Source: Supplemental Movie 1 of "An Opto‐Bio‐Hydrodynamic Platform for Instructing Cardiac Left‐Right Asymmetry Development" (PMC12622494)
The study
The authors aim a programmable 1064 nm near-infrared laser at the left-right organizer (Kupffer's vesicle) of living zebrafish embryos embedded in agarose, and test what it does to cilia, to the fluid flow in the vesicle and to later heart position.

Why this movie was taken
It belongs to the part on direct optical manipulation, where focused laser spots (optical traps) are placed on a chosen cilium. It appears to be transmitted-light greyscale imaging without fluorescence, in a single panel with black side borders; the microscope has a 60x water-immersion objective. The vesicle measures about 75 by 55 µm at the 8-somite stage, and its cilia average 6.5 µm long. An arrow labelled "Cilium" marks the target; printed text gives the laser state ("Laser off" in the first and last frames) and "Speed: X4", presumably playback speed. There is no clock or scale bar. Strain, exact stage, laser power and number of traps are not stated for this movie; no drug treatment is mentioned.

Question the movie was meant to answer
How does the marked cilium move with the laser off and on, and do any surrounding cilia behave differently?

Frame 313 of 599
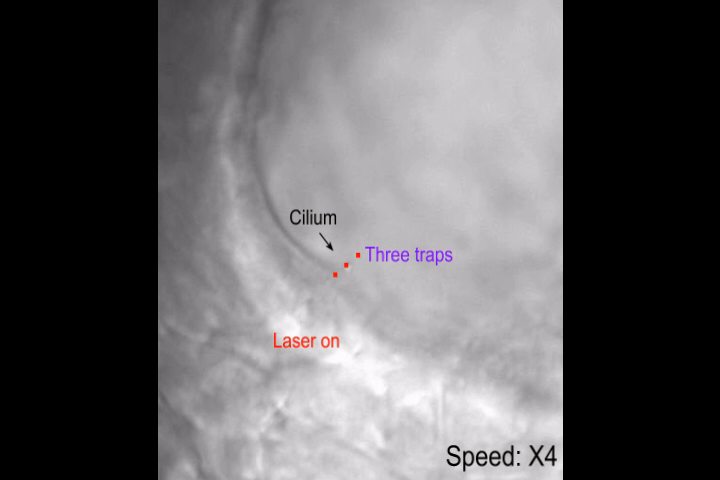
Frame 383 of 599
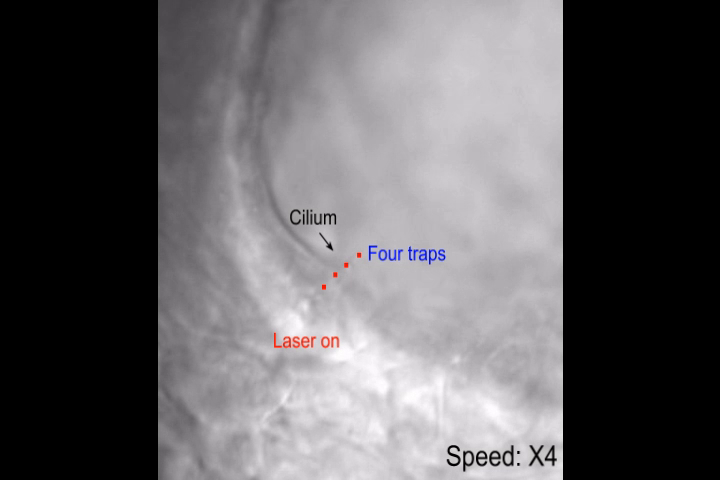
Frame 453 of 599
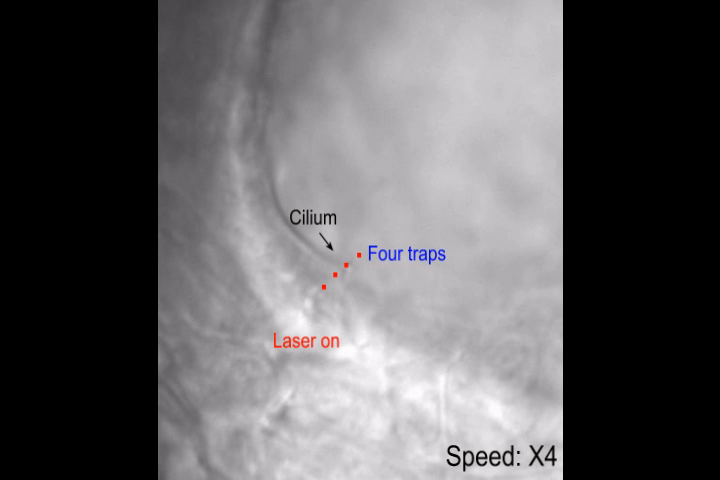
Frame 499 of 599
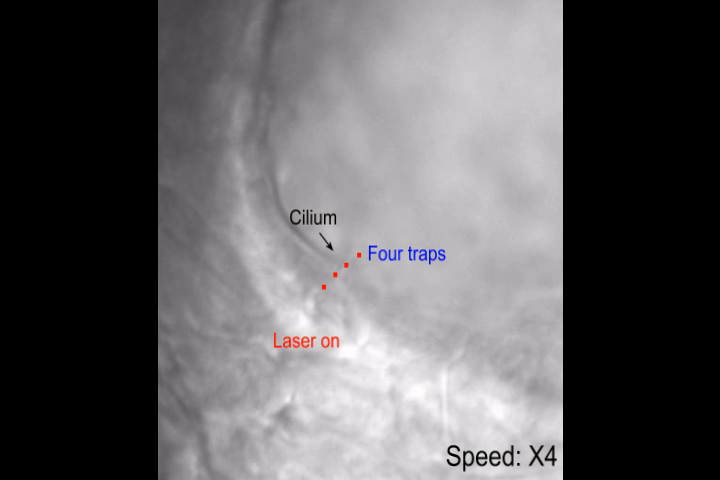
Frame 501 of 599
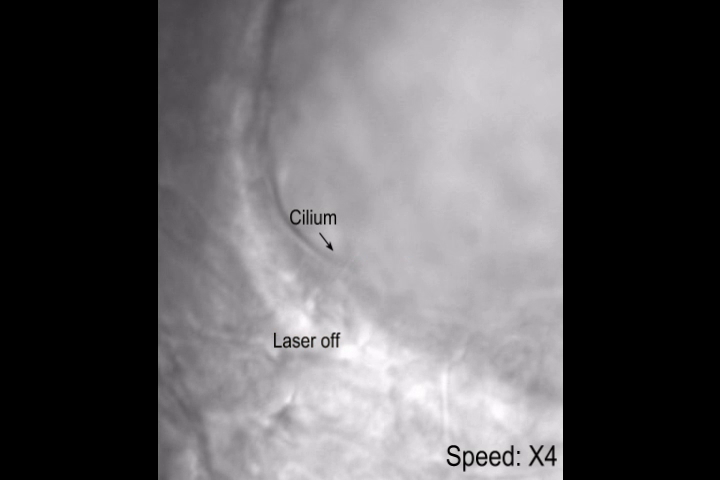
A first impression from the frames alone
Restraint appears about 34 frames after the fourth trap and keeps deepening while the traps stay fixed. Frames and notes: the fourth trap comes on at frame 316, but the outer shaft still swings to about frame 340. The swept band narrows from about 350 (roughly 1.2 to 0.8 trap spacings) and reaches about half a spacing by 453 with no further change to the traps. A simple force threshold set by trap number should act within a beat or two. Inference: the slowly drifting base may have carried the beat into line with the row, the shaft may have been captured stepwise, or the traps may have built up a slower effect on the cilium or its cell. So alignment, rather than number, may be the controlling variable.

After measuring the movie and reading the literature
Trapped cilium settles unevenly after fourth laser spot
In one filmed zebrafish cilium, adding a fourth laser trap brought the outer part mostly onto the trap row at once but with escapes for about 30 frames, and later tightening cannot be separated cleanly from embryo drift and fading contrast.

The decisive tests cannot be run here: there is one cilium in one movie, one onset of the fourth trap, and trap number, time, focus and base position change together. What follows describes that case only.

The movie shows a beating cilium in the zebrafish left-right organizer given one to four laser traps. The first reader saw restraint appear about 34 frames after the fourth trap and then deepen, and proposed alignment rather than trap number as the control.

The outer shaft changed position quickly. It lay within 6 px of the row in 0 of 11 detections in frames 297-311, 2 of 4 in 312-315 and 19 of 23 in 316-346. But it was not firmly held: four of those 23 lie far off the row, the swept band widened again at 334-341, and its spread did not narrow significantly at the label (p=0.83). The reader's swing to about 340 is therefore partly right. The mid-shaft also swung on (4.6 px in 316-346, 3.7 px before, p=0.22) and fell to 2.7 px in 347-380 (p=0.017, uncorrected).

Deepening after 350 is mixed. For it, mid-shaft spread falls to 1.2 px and off-row energy falls over 345-453 while the neighbour is flat (p=0.013). Against it, the background also falls in that window, there is no trend to 498, on-row energy rebounds at 454-476, the outer spread does not change (p=0.88), and following the base along the row leaves a threshold-dependent trend and flat energy width.

One untrapped neighbour fades over the same frames, from 303-315, and stays faint after laser off. Drift or focus probably lowers visible motion, though a far-reaching laser effect is not formally excluded. The laser does seem to act on the target: its on-row motion rises at release, 1.93 to 3.72, while the neighbour stays flat. The outer spread, however, does not widen at once (p=0.78).

Cause is untested. Sideways drift beside the base was only 0.3-0.4 px when the change occurred, which speaks against alignment, but farther tissue moved up to about 3 px. Slow heating is not excluded by the 345-453 trend.

The paper already reports gradual deceleration as traps are added and plots stability from 14% to 83%, so residual motion is expected. The images of Figs S6-S8 could not be opened. Katoh 2018 found that a tip-held cilium keeps oscillating. None of four other movies repeats the test. Most likely this is quick but marginal capture, followed by tightening that drift and contrast loss exaggerate.

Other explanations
1) Focus or drift explains all the narrowing (about 22%). For: neighbour fades on the same frames and earlier than trap 4; tissue sharpness shifts between 292 and 316; distal spread stays narrow after laser off. Against: position shift onto the row, and target energy and mid spread rise at laser off while the neighbour does not.

2) Lateral alignment by base drift (about 10%). Against: 0.3-0.4 px sideways near the base from 329 to 377, versus 2.8 px along the row; that patch touches a fixed marker and may read low. Farther tissue gives about +3 or -1.5 px from 316 to 436. For: the outer median does move -10 to -4 to -2 px. Not excluded.

3) Slow photothermal or cell effect (about 8%). For: decline in 345-453 with a flat neighbour. Against: no trend to 498, energy rebound at 454-476, prompt rise at release; the paper's heating effect speeds clockwise cilia.

4) Undersampling creates the lull and late excursions (about 5% alone). No clock, no stable target beat peak; limits every timing claim.

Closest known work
Nearest opened: PMC12622494 (source, opened): same movie; gradual deceleration with added traps and graded stability. Left as new: only the timing after the fourth trap and the outer-versus-middle difference, in 1 cilium.

PMC6197291 (Katoh 2018, opened in passages): a bead on the tip of an isolated tracheal cilium held by a 1064 nm trap kept oscillating in a linear z-directed form. Same: holding the tip does not stop the axoneme. Differs: demembranated mouse cilium in vitro, bead, no stepwise traps.

PMC7614964 (comment on Katoh and Djenoune, opened in passages): tweezers bend single cilia in mouse and zebrafish left-right organizers; calcium read-out, no arrest of a beating cilium.

PMC5606998 (search listing only, not opened): trapping of zebrafish otoliths.

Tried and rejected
My first draft said the outer shaft was restrained at once with no delay; withdrawn, because its spread test at 316 is negative and 4 of 23 detections lie far off the row. It also left out the 345-453 decline; now reported.

Whole-region energy alone was rejected because it mixes width, contrast and focus. Line tracking loses the cilium in many frames, so several thresholds were tried. A check's narrow distal values are biased by its search limit. Distal tracking is also cut at +5 px by the text overlay. No beat peak for the target, so no beat counts. The 'lining edge' patch was dropped because fixed overlays lie in or near it. A short omission at 316 cannot be excluded. Frame rate is unknown, so no seconds are given. A check ran out of memory and was rerun.

